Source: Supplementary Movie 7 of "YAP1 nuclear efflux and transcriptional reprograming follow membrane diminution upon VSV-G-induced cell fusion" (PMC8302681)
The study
The authors make cultured human cells fuse into syncytia using the viral fusogen VSV-G, triggered by a 5-10 s wash with low-pH buffer, and ask how fusion itself affects basic cell features, without tissue-specific signals.

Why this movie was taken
It belongs to the measurements of endocytic sites at the plasma membrane. SUM-159 cells, gene-edited so that endogenous AP-2 (a clathrin adapter) carries EGFP, were transfected with VSV-G and filmed live by TIRF microscopy, which lights only a thin layer next to the coverslip. White spots are AP-2-EGFP puncta. Two panels; probably a non-fusing cell (left) and a fusing cell (right), but no label says so. The blue in the right panel is not explained; it may be a cytoplasmic marker used to define time zero of fusion. Clock in min:s, 00:00 to 44:33, one frame every 16.5 s. No scale bar; the analysis used 100 µm² crops, so each panel may be about 10 µm wide.

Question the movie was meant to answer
Does the density of AP-2 spots at the membrane differ over time between fusing and non-fusing cells?

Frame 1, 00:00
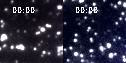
Both cells are taking up their surface membrane through clathrin-mediated endocytosis, and each AP-2-EGFP spot marks a site on the adherent membrane where this machinery has gathered. AP-2 binds PIP2 and cargo receptors on the inner leaflet and recruits clathrin, and the lattice bends into a pit that dynamin cuts free. In other work, a typical pit completes this in about a minute, while flat, adhesive clathrin plaques persist for many minutes. Spot density therefore reflects the balance between initiation and loss of sites, relative to membrane area. VSV-G, triggered by low pH, merges neighbouring plasma membranes and pools their lipids, AP-2 and cytoplasm; the experiment asks whether that alone shifts the balance.

At this first time point both membranes are already well stocked with sites. The presumed non-fusing cell (left) mixes faint spots, possibly young or abortive pits, with a few broad, intense patches that are probably plaques or several unresolved pits. The presumed fusing cell (right) carries more numerous, mostly compact spots, so the two differ in density from the outset and each is best compared with its own start. The second signal is weak there, strongest toward one corner; if it is a cytoplasmic marker, mixing may have barely begun, but one frame cannot show that.

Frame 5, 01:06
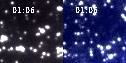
The presumed fusing cell has probably just opened a cytoplasmic connection to a neighbour. Its second signal stays near its starting level to 00:33, edges up at 00:49 and has roughly doubled by 01:06. It rises by the same proportion everywhere in the field, as a soluble cytoplasmic marker would if it mixes across 10 µm faster than it arrives. In the same study's confocal movie of a labelled donor cytoplasm, receiver cells likewise fill after fusion. A display change or added tint would look the same.

Its AP-2 sites were already turning over quickly before that rise. Several compact spots disappear within one or two frames, one bright site fades after 00:33, and new spots appear nearby. These are probably pits that were internalised or aborted, though 16.5 s sampling cannot separate the two. The number of sites does not clearly jump with the marker.

In the presumed non-fusing cell, the broad patches persist for the full minute, which favours plaques or long-lived clusters. Between them, a few small sites appear or brighten as they gain AP-2, so initiation continues there too.

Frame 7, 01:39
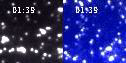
The presumed fusing cell keeps taking on the second signal, which brightens in near-equal steps at 01:22 and again at 01:39, evenly across the field. If it is a cytoplasmic marker, this patch of cell is well mixed and the supply is what limits filling: either a narrow fusion pore or neck, or the distance to a connection that may lie tens of µm outside the field. A one-off display change now looks less likely, though added tint remains possible.

Its AP-2 sites go on turning over during this filling. Two compact spots vanish together by 01:22, an elongated cluster shrinks to one spot, and new sites appear nearby, so mixing has not halted initiation or loss. Density shows no clear change yet.

The presumed non-fusing cell keeps nearly the same set of sites, small ones included, apart from a slight common drift. Its slower turnover probably reflects longer-lived coats, a difference already present before the marker rose and so not attributable to fusion.

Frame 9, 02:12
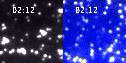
The presumed fusing cell keeps building and losing endocytic sites within tens of seconds while the second signal is still rising. Two faint sites present at 01:55 become bright, compact spots by 02:12, which fits fast AP-2 recruitment as a coat grows. The rising second signal cannot explain this, because neighbouring sites stay faint. Over the same interval, an adjacent bright pair vanishes by 01:55, and another pair dims strongly by 02:12, probably through uptake or abortion. New bright sites lie mostly in one upper region and losses more centrally, so sites are shifting locally without a clear net change in density.

The second signal has now climbed for over a minute, and the last step is the smallest in the darkest parts of the field as in the brightest. If it is a cytoplasmic marker, that supports exchange limited by the fusion connection or the distance to it, now slowing toward equilibrium.

The presumed non-fusing cell retains nearly all its sites apart from common drift. Its broad patches have lasted more than two minutes, which strengthens the plaque reading, though unresolved clusters of pits remain possible.

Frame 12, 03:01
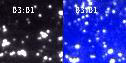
The presumed non-fusing cell now clearly completes endocytic-site losses of its own. One compact site beside the largest patch dims by 02:45 and is gone by 03:01, and a small site on that patch's other side fades strongly at 03:01. AP-2 leaves over several frames, which fits coat disassembly or slow uptake, although movement out of the thin TIRF layer would look similar. The broad patches beside them persist, so this is local loss rather than whole-membrane lift-off or bleaching. It tempers my earlier picture of a nearly static cell: small sites do turn over, only more slowly.

The presumed fusing cell loses a bright central pair by 02:28 and gains a row of compact sites in its upper part by 03:01. One site, though, grows brighter and wider in place, and a few broad sites persist, so it too probably mixes short-lived pits with longer-lived coats or clusters. Net density still shows no clear shift. The second signal stops rising after 02:28 even where it is still below the display limit, so marker exchange, if that is what it reports, has reached a plateau here.

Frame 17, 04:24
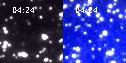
The presumed fusing cell has begun to gain AP-2 at its membrane, about two to three minutes after its second signal started to rise. AP-2-bright area grows from about 8% to 11%, nearly all of it in the upper membrane, where bright sites multiply and widen, while the lower membrane stays level. The second signal sits at its plateau, so tint does not explain the gain. Turnover continues: a central row of sites assembles from 03:18 and is largely gone by 04:07, a lifetime of under a minute that fits ordinary pits. Just above it, one site instead gains AP-2 until it is broad and bright, suggesting a growing coat or merging neighbours.

The presumed non-fusing cell is remodelling its long-lived AP-2 assemblies from their edges. The largest central patch loses one flanking site by 03:51 and the opposite one, after dimming at 04:07, by 04:24, leaving a compact core. The patch near the cell's left side resolves into several spots. This weakens my plaque reading: some patches are probably clusters of separate coats, perhaps around a plaque core. Initiation continues, as a faint pair below the central patch strengthens into a short chain and two new sites appear at 04:07 and persist in open membrane.

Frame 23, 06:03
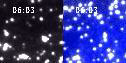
The presumed fusing cell goes on gaining AP-2: bright area reaches about 14% of the membrane, against 8% at the start, and the gain begins to spread from upper to lower membrane. Local swings ride on that rise. Central membrane empties of several sites by 05:13-05:30, then refills by 06:03, and one site there comes and goes within about a minute. The long-lived bright site persists and gains a new neighbour below, so adjacent initiation probably explains its elongation. The second signal stays near its plateau.

The presumed non-fusing cell is adding endocytic sites slightly faster than it loses them in this stretch. One site nucleates in open membrane between the left patches at 04:40, gains AP-2 until about 05:13 and is still there at 06:03, so its coat has already lasted over 80 s. Others grow near the cell's lower right and, from 05:13, on the flank of the largest patch, where earlier sites were lost. An upper site dims by 05:13 and recovers by 06:03, suggesting a hotspot where a new coat forms after the last leaves, although brief movement out of the TIRF layer is possible. A satellite of the left cluster fades over about 30 s, supporting the cluster reading.

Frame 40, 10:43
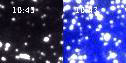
The presumed fusing cell is gathering AP-2 fastest now: bright area climbs from about 14% to 22% of the membrane, and resolvable sites from about 47 to 52, so both site number and site size grow. The elongated central pair is down to small scattered sites by 06:52. Two neighbouring bright sites then build up from 07:42 and nearly touch by 09:54. By 10:43 one is a broad, intense assembly, while the other has shrunk to small satellites. This revises my view of one continuously long-lived coat there: repeated initiation at a hotspot fits better, a pattern described in other cells (PMC2731173). Clusters in its upper and lower membrane also fill out. Merged sites make the count a minimum, and haze between sites rises too, so closer contact with the glass could add to the gain. The second signal stays high.

The presumed non-fusing cell drifts the other way. Its upper left-side patch shrinks to one site by 07:42 and is gone by 10:43, and the central patch compacts; resolvable sites fall from about 37 to 31. Initiation continues, since a site faint at 06:03 strengthens and lasts about four minutes. Gradual bleaching could exaggerate the dimming, but not the new growth.

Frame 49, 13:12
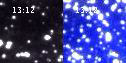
The presumed fusing cell is now spreading endocytic sites more evenly, with small sites filling formerly sparse central and lower membrane. Its resolvable sites rise to about 59, the most so far and half again as many as at the start, so density has increased overall. A two-site cluster on its left side becomes a chain by 11:33 and is mostly gone by 12:22, as if separate coats formed and left one by one. The site beside the dominant assembly swells until 12:06, then collapses to small remnants by 12:39, which fits uptake or disassembly. The dominant assembly itself persists, so AP-2 accumulates both as new small sites and in larger assemblies. The second signal remains high.

In the presumed non-fusing cell, two sites nucleate in open membrane by 11:33 and gain AP-2 over about a minute, slow coat growth, while a compact site near the lowest patch fades within 50 s. That patch separates into a discrete spot and a longer remainder by 12:39, further support for clustered coats. Initiation nearly matches loss, with a slight decline in resolvable sites.

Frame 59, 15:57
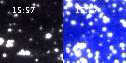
The presumed fusing cell is dismantling its dominant AP-2 assembly while building another, so total AP-2 at its membrane holds at nearly three times its starting area. The old assembly narrows and divides into lobes by 14:01, then shrinks to one compact spot by 15:57. A bright neighbour forms at 14:01 and is gone by 15:07, an ordinary pit lifetime. Meanwhile new sites above the lower-left cluster brighten and join it, making one broad assembly by 15:07. Separate coats starting and leaving at a hotspot probably explain both. Small sites thin out across central membrane and resolvable sites fall to about 51, so the even spreading I described at 13:12 was transient, and bright area shifts from upper to lower membrane. The second signal stays high.

The presumed non-fusing cell shows two kinds of site. One, barely visible at 14:34, is bright by 15:07 and still gaining AP-2 at 15:57. Another, above the lowest patch, appears at 14:01, peaks faintly at 14:34 and is gone by 15:57, perhaps an abortive coat. The central patch loses its flanking site after 15:07, while its core persists.

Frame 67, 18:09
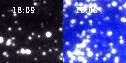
The presumed fusing cell keeps redistributing its endocytic sites toward its lower membrane, and AP-2-bright area edges up to about a quarter of the field. A broad assembly in its upper right part is intact at 16:13 and mostly gone by 16:46; a brief pair rebuilds there by 17:19, then fades. The lower-left assembly breaks its arc and becomes a loose diagonal band, as sites form toward the cell centre and along the lower edge. Near the dominant hotspot, one seemingly stable bright site nearly vanishes at 17:19 and is bright again by 17:52, so a new coat has probably replaced the old one, although brief movement out of the TIRF layer is possible. The second signal stays high.

The presumed non-fusing cell adds sites in open membrane. One central site brightens by 16:46, followed by neighbours at 17:03 and 17:52, while another toward its lower right goes from faint at 17:19 to bright by 17:52. The left cluster separates into four spots around 16:46-17:03, and the lowest patch drops from three lobes to two, further support for clustered coats. Small-site density rises locally without fusion, but the whole field does not gain: resolvable sites stay near 27.

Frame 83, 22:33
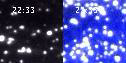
The presumed fusing cell assembles and clears a whole arc of endocytic sites. Scattered sites at 18:42 become a curved row across its central membrane by 18:58; the row persists at 19:31, thins at 19:48 and is mostly gone by 20:21, a pit-like lifetime. Such near-synchrony suggests a shared local cause, perhaps lipid or actin organisation, or membrane curving toward and away from the glass. The second signal between sites barely changes as the arc clears, so it gives little support to lifting. The bright site at the arc's end outlasts the row, fades by 20:37 and is rebuilt by 21:10, again favouring hotspot reuse. Small sites then refill the centre, while an upper-left site grows into a broad assembly by 22:33. Total AP-2-bright area dips with the arc but returns to about 26%, more than three times its start.

In the presumed non-fusing cell, one site nearly disappears at 18:58, returns by 19:31, then gives way to a faint pair by 22:33, while its neighbour gains AP-2 for minutes. The left cluster loses its flanking spots and the lowest patch separates into lobes, so long-lived assemblies keep remodelling without fusion.

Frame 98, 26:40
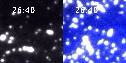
The presumed non-fusing cell is extending its lowest AP-2 patch by starting new sites around it. The patch's left flank nearly empties by 23:55, but new sites appear there and beyond it by 24:28 and gain AP-2 until a beaded row links the patch to a formerly isolated site at 26:40. The lobes have meanwhile joined into one bar, so the separation in my last note was not lasting breakdown: coats probably come and go around a stable core. The row may follow an adhesion or actin-rich strip, which is unlabelled here. A satellite below the patch lasts about two minutes. A higher bright site collapses by 23:55, and a site nearby peaks at 25:51, then fades. Gains and losses look balanced.

The presumed fusing cell still reorganises faster. Its broad upper-left assembly fragments by 24:45 and leaves two main spots, while a right-central site dims by 23:55, then rebuilds into a large assembly by 25:51. The lower-left clusters join into a triangular mass by 25:18 that narrows to a diagonal band by 26:40, when sites strung above the right-central assembly have mostly cleared. Site count is steady near 52, but bright area creeps up to about 27%, so AP-2 is accumulating in larger assemblies.

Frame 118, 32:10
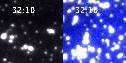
The presumed fusing cell is gathering AP-2 into larger assemblies in its lower membrane without losing small sites elsewhere. Its lower-left diagonal band breaks up by 28:36, but sites below it thicken and join over the next minutes into the broad, intense assembly at 32:10. Saturated, merged spots could hide many pits there, so a count would underestimate initiation. Just above, two compact spots lengthen into a slanted assembly by 30:15, then shorten. The right-central assembly fragments by 28:36 and is replaced by a several-site cluster, which itself largely clears by 31:21, again favouring hotspot reuse. Total AP-2-bright area stays near 28%, more than three times the start, so these shifts move AP-2 around within a raised level.

The presumed non-fusing cell loses its beaded row: the sites farther from the patch fade together between 27:30 and 28:36, so any underlying adhesion or actin strip did not keep them there. The bar absorbs its nearest neighbour, then resolves into lobes again. One site of the left pair almost vanishes at 31:21 and is bright again by 32:10, suggesting rapid re-initiation, although brief movement out of the TIRF layer is possible.

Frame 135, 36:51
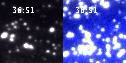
The presumed fusing cell continues to concentrate AP-2, now joining neighbouring assemblies into one branched complex, while bright area rises to about 31% of the field. The slanted assembly above the large lower one shrinks to two spots by 33:00, regrows from 34:35 and connects with it by 36:51, so re-initiation at a hotspot fits better than one enduring coat. A small site to its left swells between 34:35 and 36:01 and persists. On the right, several sites merge into a broad assembly by 34:35, then separate into lobes. Meanwhile a band of upper-central membrane loses most small sites by 35:12. The second signal was already dimmer there at 32:10 and does not fall as the sites go, so new lifting from the glass is not needed to explain the loss. Sites are therefore shifting to the lower membrane, where merging leaves their true number uncertain.

The presumed non-fusing cell starts more small sites. One in open membrane appears by 34:35 and lasts over two minutes; near the left cluster, a few sites dim by 36:01, then several faint ones form by 36:51. The right-hand patch sheds its flank by 35:12 but keeps a compact core, as other patches did.

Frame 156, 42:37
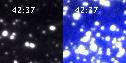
The presumed fusing cell brings AP-2 at its membrane to its highest level so far, then disperses the branched complex. Bright area is about a third of the field at 38:30-39:36 and eases to about 30%, still nearly four times the start. The upper branch detaches by 37:57, the lower mass breaks into several assemblies by 39:36 and opens into an arc by 40:42, and separate clusters remain at 42:37. Such piecemeal breakup fits many coats leaving independently, and makes the concentration in my last note temporary. Beyond it, an elongated right-hand assembly gives way to smaller sites by 39:36, and a compact site nearby, bright by 40:42, persists. A broad left-hand site shrinks by 37:57, regrows by 39:03-39:19 and is faint by 40:09, again like hotspot reuse.

The presumed non-fusing cell loses several small sites, especially toward its lower right by 41:48, and looks modestly sparser. One site above the lowest patch gains AP-2 until 40:42, then fades. The patch itself resolves into two spots whose relative brightness reverses, strengthening the view of separately exchanging coats. The other large patches look steady only because they saturate the display, so slow bleaching may contribute to the loss of faint sites.

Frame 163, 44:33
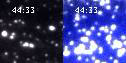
The presumed fusing cell is rejoining AP-2 assemblies in its lower membrane while breaking others up above. By 43:10 two of the three separated lower clusters are joined by bright sites into a U-shaped complex that lasts to 44:33, so the dispersal in my last note was temporary. The slanted assembly above it resolves into a row of spots and shrinks. Between 43:27 and 44:00 the broad upper-left and top assemblies both give way to compact spots, probably as many coats leave at similar times. Small sites then populate the upper right.

The presumed non-fusing cell regains small sites: an upper trio strengthens, several faint spots appear by 44:00, and the lowest patch gains a flank. A site near the right-hand patch brightens at 42:54 and is gone by 44:33. Its sparseness was therefore partly transient.

The two cells end far apart. AP-2-bright area in the presumed fusing cell has gone from about 8% to 32%, and resolvable sites from about 38 to 51, a minimum because merged spots hide coats. In the non-fusing cell area has fallen from about 10% to 4% and sites from about 36 to 28. The movie therefore shows a sustained density increase after the second signal rose, though one pair cannot prove that fusion caused it.

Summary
Both cells keep taking in surface membrane through clathrin-mediated endocytosis. AP-2 gathers at the membrane, helps build a coat and leaves when the pit is internalised or aborted. In the presumed non-fusing cell, small sites come and go over one to several minutes around a few patches that last most of the movie. Those patches remodel at their edges, as when a beaded row joins the lowest patch by 26:40 and fades by 28:36, so they probably contain separate coats around stable cores.

The presumed fusing cell turns sites over faster, even before its second signal rises between 00:49 and about 02:28. If that is a cytoplasmic marker, a fusion connection opened then. AP-2 begins to build up between 03:01 and 04:24, first in upper membrane and then below. By 13:12 small sites are most numerous, alongside several broad assemblies. An arc of sites clears between 19:31 and 20:21, and from about 32:10 AP-2 repeatedly gathers into large lower complexes that disperse by 42:37 and rejoin by 44:33. Single sites also look broader later, so each may hold more AP-2 or several coats.

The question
Yes for this pair. AP-2-bright membrane in the presumed fusing cell stays near 8% to 03:01, then reaches 14% at 06:03, 22% at 10:43, 27% at 26:40 and 32% at 44:33. Its resolvable sites rise from about 38 to 59 at 13:12 and then stay near 50. The non-fusing cell falls from about 10% to 4% of membrane and from about 36 to 28 sites, in part perhaps through bleaching. The second signal was already at its plateau before the gain, so tint does not explain it.

Later counts are minima because merged, saturated assemblies hide individual coats. Haze between sites also rises in the fusing cell, so closer contact with the glass could contribute. It has under a minute of baseline and is one unlabelled example, so fusion is not proven as the cause.

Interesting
First, the fusing cell repeatedly builds AP-2 assemblies that break up and reform (10:43, 36:51, 44:33). Fusion might create endocytic hotspots through altered lipids, tension or actin. Pits forming one after another at hotspots are known in other cells (PMC2731173). I am confident of the clustering, less so of the cause. Super-resolution imaging with clathrin and dynamin markers, with actin or tension perturbed, would test this.

Second, an arc of sites forms by 18:58 and clears within about a minute at 19:31-20:21, while the second signal between sites hardly changes. This could be coordinated uptake, or a small lift from the glass that a cytoplasmic signal would not reveal; confidence is low. A membrane dye in TIRF, alongside epifluorescence of AP-2, would separate them.

Third, the second signal fills the field evenly over about 90 s, although a soluble protein should cross this area in seconds. A narrow fusion neck, or a connection tens of µm away, could limit supply. In the same study's confocal movie a labelled cytoplasmic marker also takes minutes to fill receiver cells. Confidence is moderate if this is such a marker. Faster imaging of tracers of different sizes in both partner cells would test it.

